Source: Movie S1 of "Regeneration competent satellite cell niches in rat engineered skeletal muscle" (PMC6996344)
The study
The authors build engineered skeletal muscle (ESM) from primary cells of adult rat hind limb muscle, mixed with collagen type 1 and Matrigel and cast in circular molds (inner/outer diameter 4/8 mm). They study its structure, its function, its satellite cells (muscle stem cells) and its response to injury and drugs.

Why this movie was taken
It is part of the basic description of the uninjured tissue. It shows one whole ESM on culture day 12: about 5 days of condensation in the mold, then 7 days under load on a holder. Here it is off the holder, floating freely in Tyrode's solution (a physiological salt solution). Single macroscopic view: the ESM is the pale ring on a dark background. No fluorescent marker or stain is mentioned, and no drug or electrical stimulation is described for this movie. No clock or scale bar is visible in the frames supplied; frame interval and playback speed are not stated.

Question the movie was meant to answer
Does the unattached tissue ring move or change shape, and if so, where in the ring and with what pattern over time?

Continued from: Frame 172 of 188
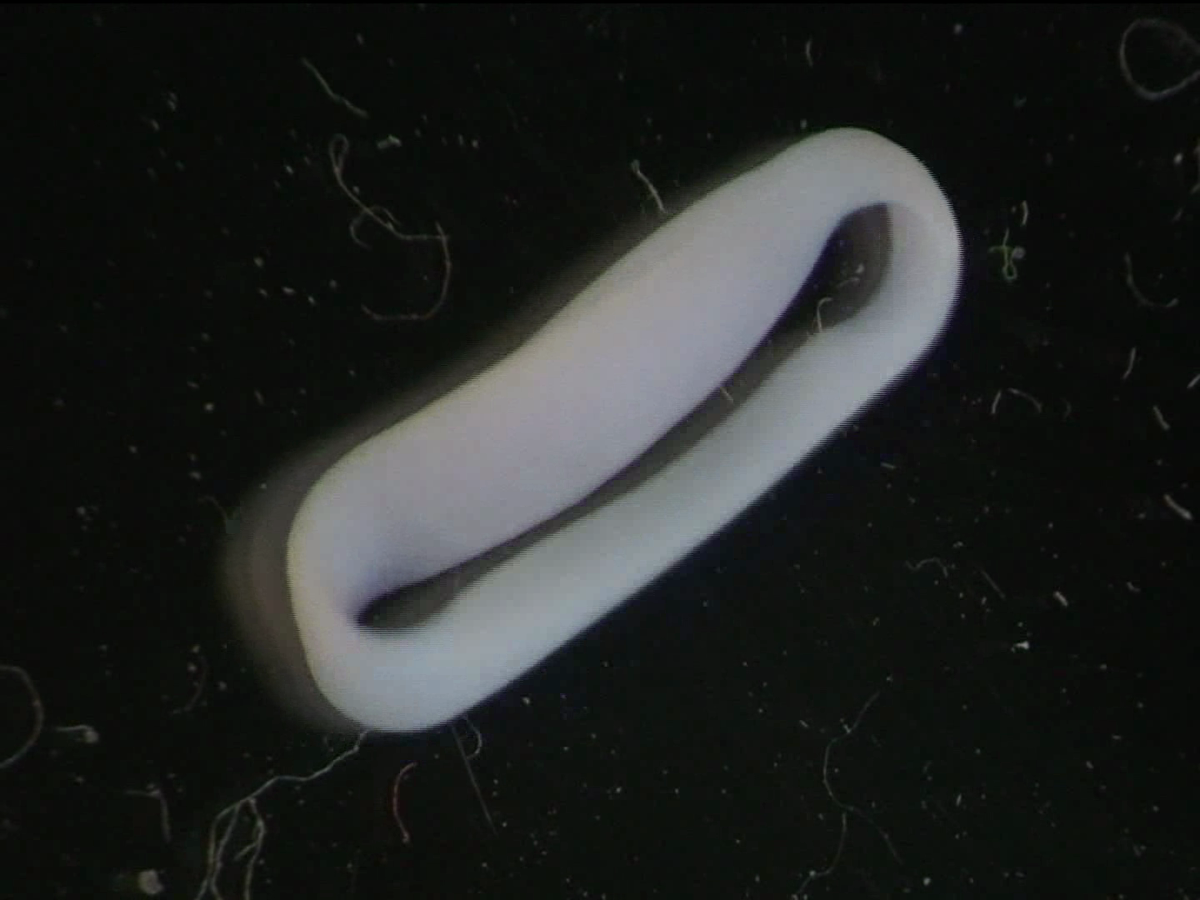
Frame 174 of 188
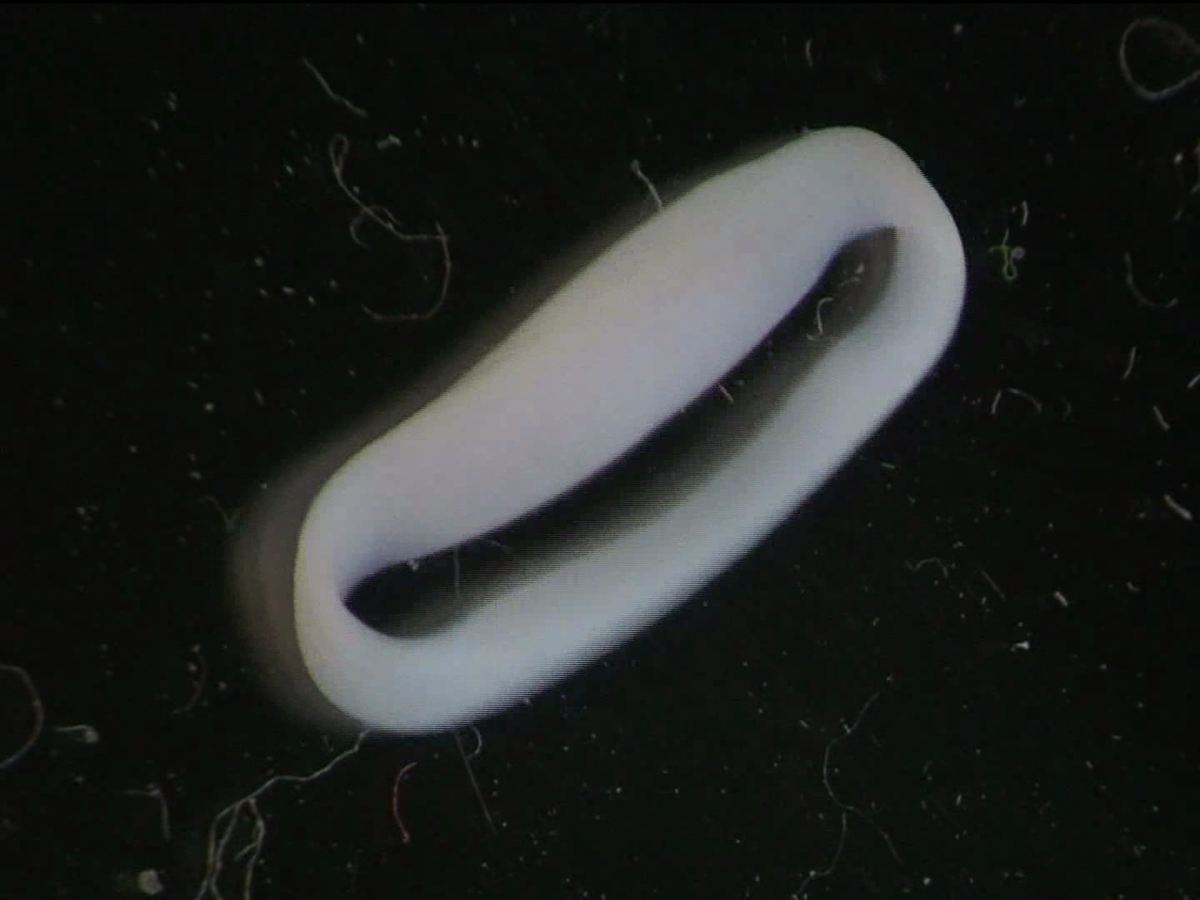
The arms of the muscle ring spring apart again after closing at frame 172, but the ring as a whole stays contracted. The narrow arm swings outward at frame 173, with strong interlace splitting, and more at frame 174, until its outer contour bows out further than at rest and the slit widens. The broad arm recoils about half as far, its outer dip becoming shallower. Over the same frames the end far from the dip keeps drawing inward, so the ring shortens end to end, and its outline keeps more than four-fifths of its shortening.

This matches the first episode, where the arms also reopened while the far end was still coming in. In such a short loop, drawing the ends together pushes the sides outward, and the bent collagen matrix adds elastic recoil. Opening of the slit is therefore a poor gauge of relaxation: many myotubes are probably still pulling, even if calcium has begun to fall in some of them.

The repeat of this order in two separate contractions makes chance drift an unlikely reason. Earlier relaxation in the arms than near the ends remains another explanation.

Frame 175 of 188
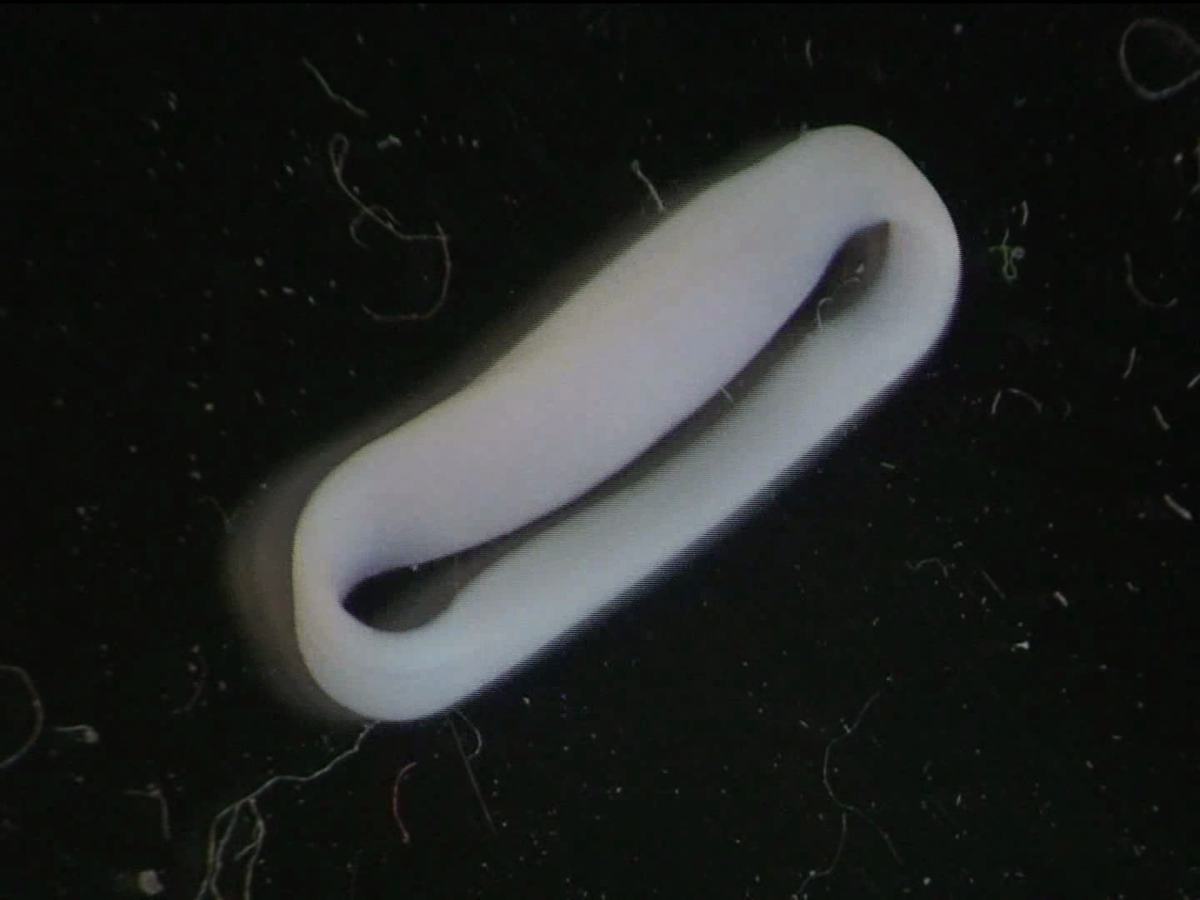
The muscle ring contracts again before it has relaxed, so the second episode contains at least two pulses of force. Between frames 174 and 175 the narrow arm reverses direction and swings back toward the broad arm, closing the slit to about its earlier width, while its outer contour straightens. Strong interlace splitting along this arm shows that it is still moving fast. The broad arm also moves back in, by about half of its full excursion, and the far end stays drawn in.

The outline becomes shorter than at the first closure, about 4% below rest against 3%. A passive rebound could swing the arms back together but should not shorten the loop further, so new cross-bridge force is the better reading: some myotubes probably fired again, releasing calcium while earlier tension remained. In skeletal muscle generally, such closely spaced pulses give partial summation, or unfused contraction, and the deeper shortening here fits that.

No such inward reversal occurred during the slow release of the first episode, so it does not need the same explanation. Whether the same myotubes fired twice or another group fired late remains unresolved.

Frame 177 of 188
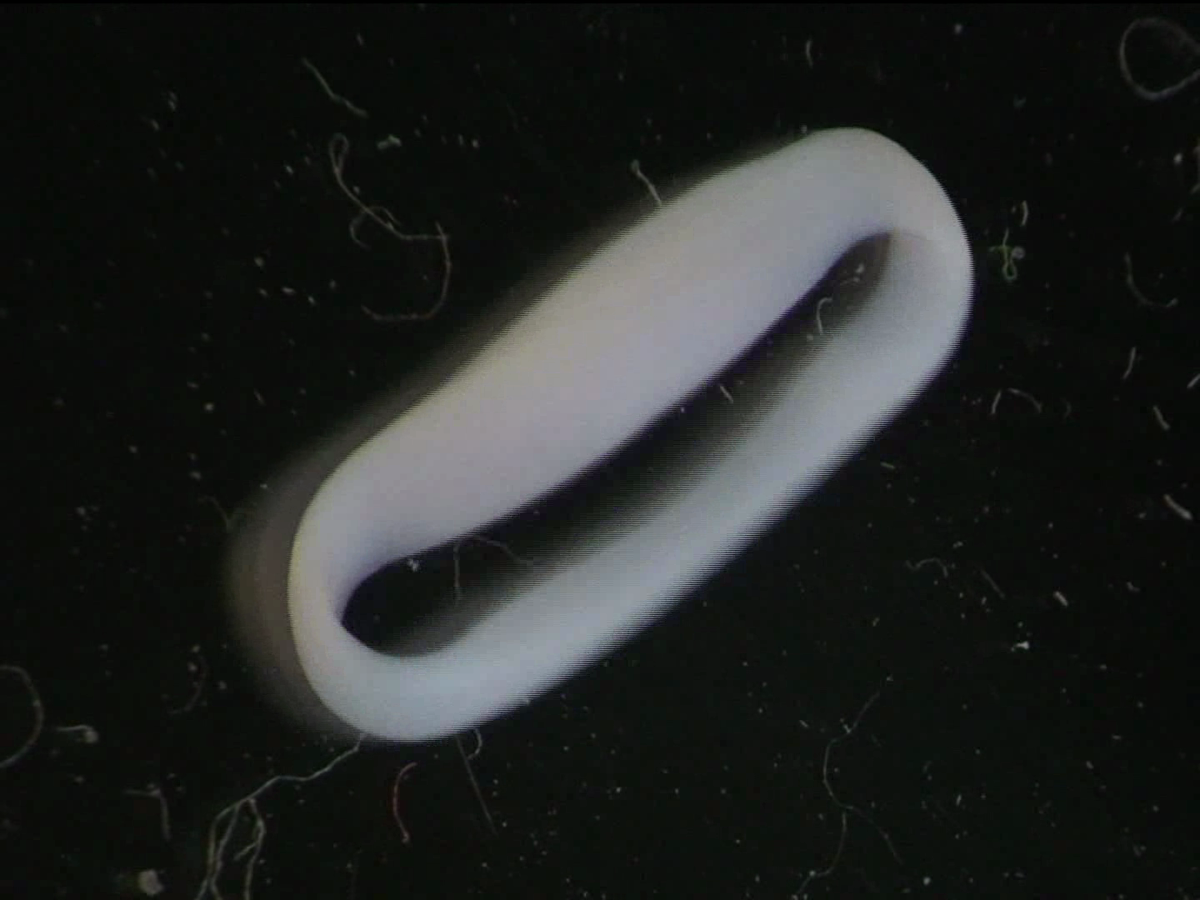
The muscle ring is now truly relaxing from its second pulse of force, which peaked close to frame 175. At frame 176 the slit is only slightly wider, but both rounded ends have already begun to move apart. By frame 177 the narrow arm swings away quickly, with strong interlace splitting, and the opening widens sharply; the broad arm's outer dip becomes shallower. The outline has regained more than half of its lost length.

This differs from the reopening at frames 173 and 174, when the ends were still coming together and the loop stayed short. Arms and ends now move apart together, so the tissue is lengthening and not just changing shape or drifting. Calcium is probably falling in most of the active myotubes at once, leaving too few attached cross-bridges to resist the bent collagen matrix.

Two pulses separated by a brief reopening of the arms support repeated firing and not a sustained contracture, though a third pulse could still follow.

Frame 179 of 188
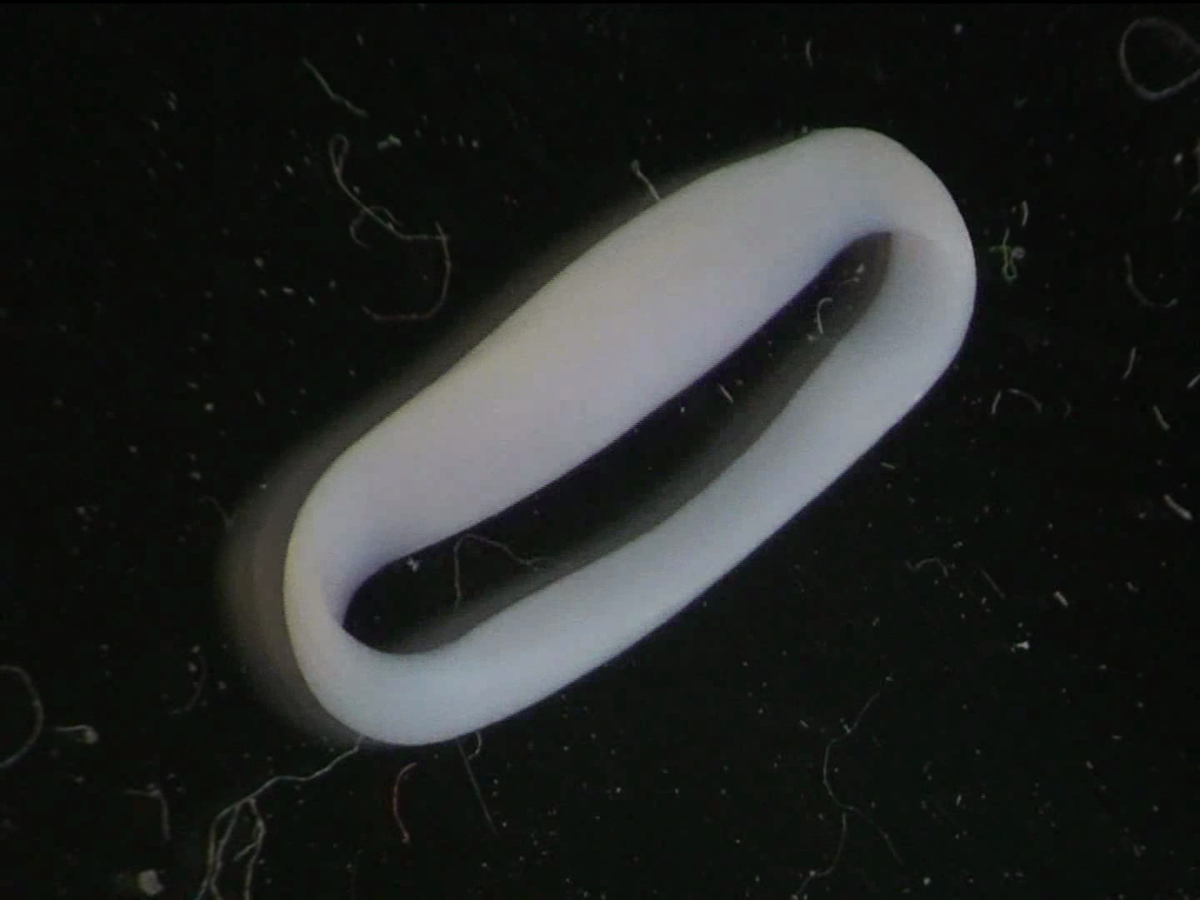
The muscle ring's fast relaxation is over, and it now eases back slowly, with no third pulse so far. By frame 178 the narrow arm has made most of its outward swing: its interlace splitting has gone and its outer contour is bowed again. From frame 178 to 179 the opening still grows by several percent as both arms edge apart, while the rounded ends barely move. The outline is within about 1% of its resting length.

This matches the slow phase at frame 25: most cross-bridges have probably detached, and the collagen matrix recovers viscoelastically against a small remaining tension. Both episodes thus end with the same kind of tail, as expected if the same passive material does the restoring each time, whatever the pattern of firing before it.

The narrow arm's inward bulge is distinct again. It was present before any contraction and returns after each one, which supports a built-in resting shape over lingering contraction, although steady tension could still contribute.

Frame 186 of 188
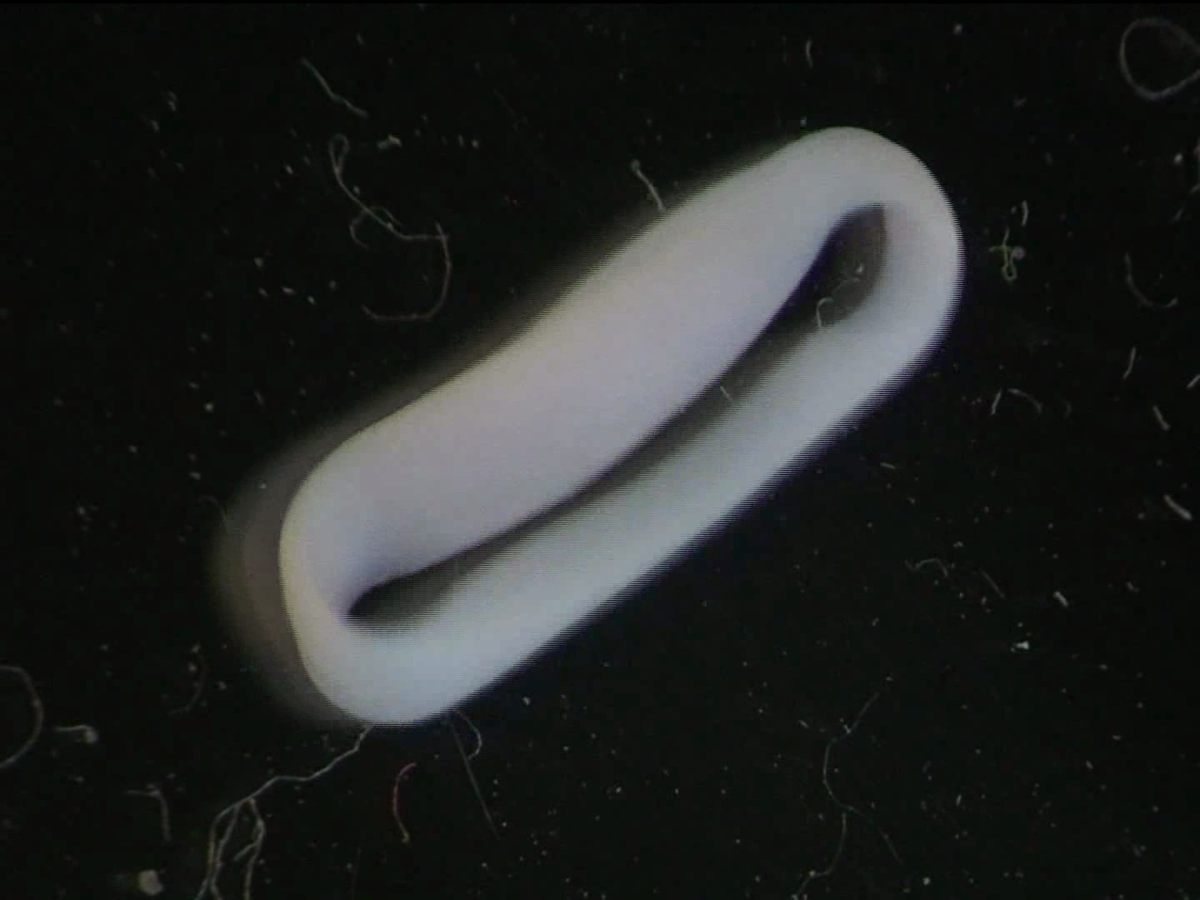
The muscle ring contracts again, soon after it had almost settled. Through frame 184 the arms creep only slightly outward. At frame 185 the narrow arm suddenly swings inward with strong interlace splitting, and by frame 186 it has closed most of the opening to a slit and its outer contour is straight. The broad arm's outer dip deepens, and both rounded ends draw inward, the one nearest the dip more than the other. The outline is about 3% shorter than at rest, close to the first two closures.

Because the tissue had nearly stopped moving first, this is a separate activation, not elastic rebound or summation with the previous pulse. Myotubes probably fired anew, releasing calcium that was again available after only a short rest.

This onset comes about 15 frames after the previous episode's, against about 152 before that, so strong activity is irregular, unlike the steady faint flutter seen between the first two episodes. Fluctuating membrane excitability could group the firing, but a recurring outside trigger is not excluded. The same shape returns each time, so either the same myotubes take part or the flexible narrow arm shapes the response.

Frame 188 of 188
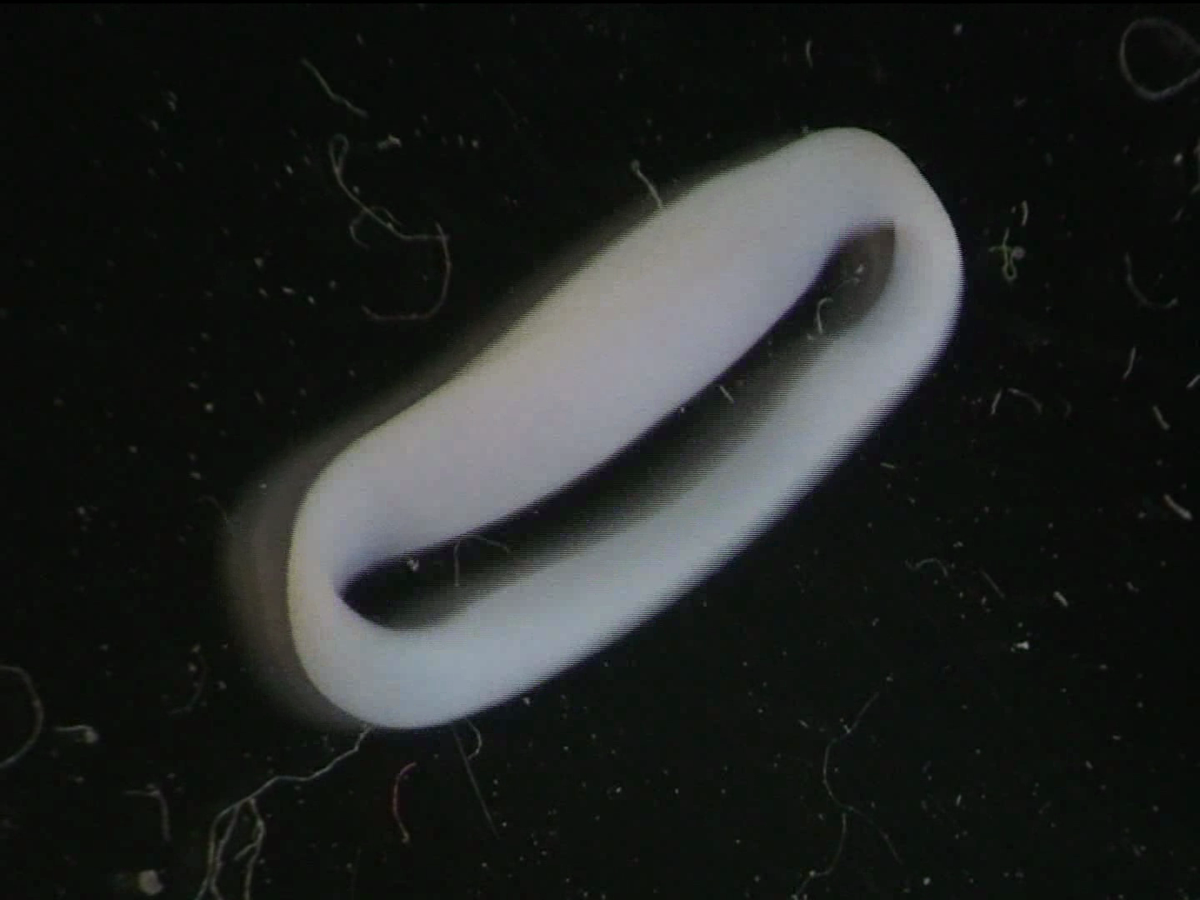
The arms of the muscle ring spring apart after its third contraction, but the movie stops while the tissue is still short. The slit stays nearly closed at frames 186 and 187. By frame 188 the narrow arm swings outward fast, with strong interlace splitting, and its outer contour bows again; the broad arm recoils less, its outer dip becoming shallower. Meanwhile the end far from the dip still draws inward, the other end has barely begun to move out, and the outline keeps roughly four-fifths of its shortening.

The same order followed the other two closures: the arms part first while the far end keeps coming in. A shortened loop whose ends approach must bow at its sides, so elastic recoil of the bent matrix can reopen the slit before most cross-bridges have let go. Full relaxation is therefore not shown here, and another pulse, as in the second episode, cannot be excluded.

Overall, the unattached tissue moves in brief, irregularly spaced strong contractions, largest in the narrow arm, with a faint regular flutter during the long interval between the first two. The repeated shape and reversibility favour coordinated spontaneous myotube firing, but neither the trigger nor where it starts is shown.

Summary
The ring is a living actuator. Myotubes supply brief pulling force, and the compacted collagen matrix joins them together and restores the shape afterward. Without a holder, shortening bends the tissue. The sequence of depolarization, calcium release and cross-bridge pulling is known from muscle generally and is not visible here.

Frames 1–11 repeat one image; the ring then rests until it contracts at frames 18–20, with the long arms converging and the narrow arm moving most. The opening falls below a quarter of its width, and the outline shortens by about 3%. The arms spring apart from frame 21 while the loop is still short; most length returns by frame 25, and slow creep ends by about frame 49. No strong contraction follows until frame 170, but a faint flutter widens the opening by up to about 1% every 13–14 frames (near frames 46, 59, 73, 86, 100, 113, 126, 140 and 154). The second episode begins at frame 170 and closes the slit near frames 172 and 175; its fast relaxation ends by frame 178. A third starts at frame 185, peaks at frames 186–187, and the movie stops with the arms reopening but the outline still short. Real times are unknown because the frame interval is not given.

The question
Yes, the unattached ring moves and changes shape. The whole ring takes part: both arms converge and slow together, the narrow arm travels about twice as far, and the ends draw in. After each closure the arms part first while one end keeps coming in, so opening width alone is a poor gauge of muscle force. Strong onsets come about 152 and then 15 frames apart, so strong activity is intermittent and irregular; three episodes cannot define a rhythm. The weak flutter between the first two is regular. This pairing fits the movie's legend, which describes fibrillation and spontaneous synchronized contractions. The shape recovers almost fully after the first episode, to within about 1–2%. The largest movement need not mark where force begins, and one tilted view hides out-of-plane motion.

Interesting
The myotubes act together without a nerve. Similar rings made from human cells also contract spontaneously (PMC9745484), and cultured rat myotubes can fire in joint bursts, apparently through electrical connection (PMC5095645). Residual coupling, mechanical triggering or a few dominant myotubes could each explain it here. I am moderately confident of the coordination and unsure of its cause. Calcium imaging with gap-junction blockers, and tetrodotoxin to stop sodium-driven firing, would test this.

Activity has two grades, a weak regular flutter and rare strong twitches. In denervated fibers, fibrillation arises from spontaneous sodium-channel opening (PMC4273590). I am confident the flutter is tissue movement, because the debris stays still, but not that it is myotube firing: a periodic bath movement could mimic it. Recording in a still, isolated bath with membrane-potential measurements would help.

The second episode has two pulses. The second shortens the loop further (about 4% against 3%), which elastic rebound should not do, so I am fairly confident of renewed firing there.

The arms respond unequally, through local stiffness, thickness, myotube density or viewing angle. I am confident of the difference, not its source. Two-angle filming, stiffness mapping and sectioning each arm would separate these.

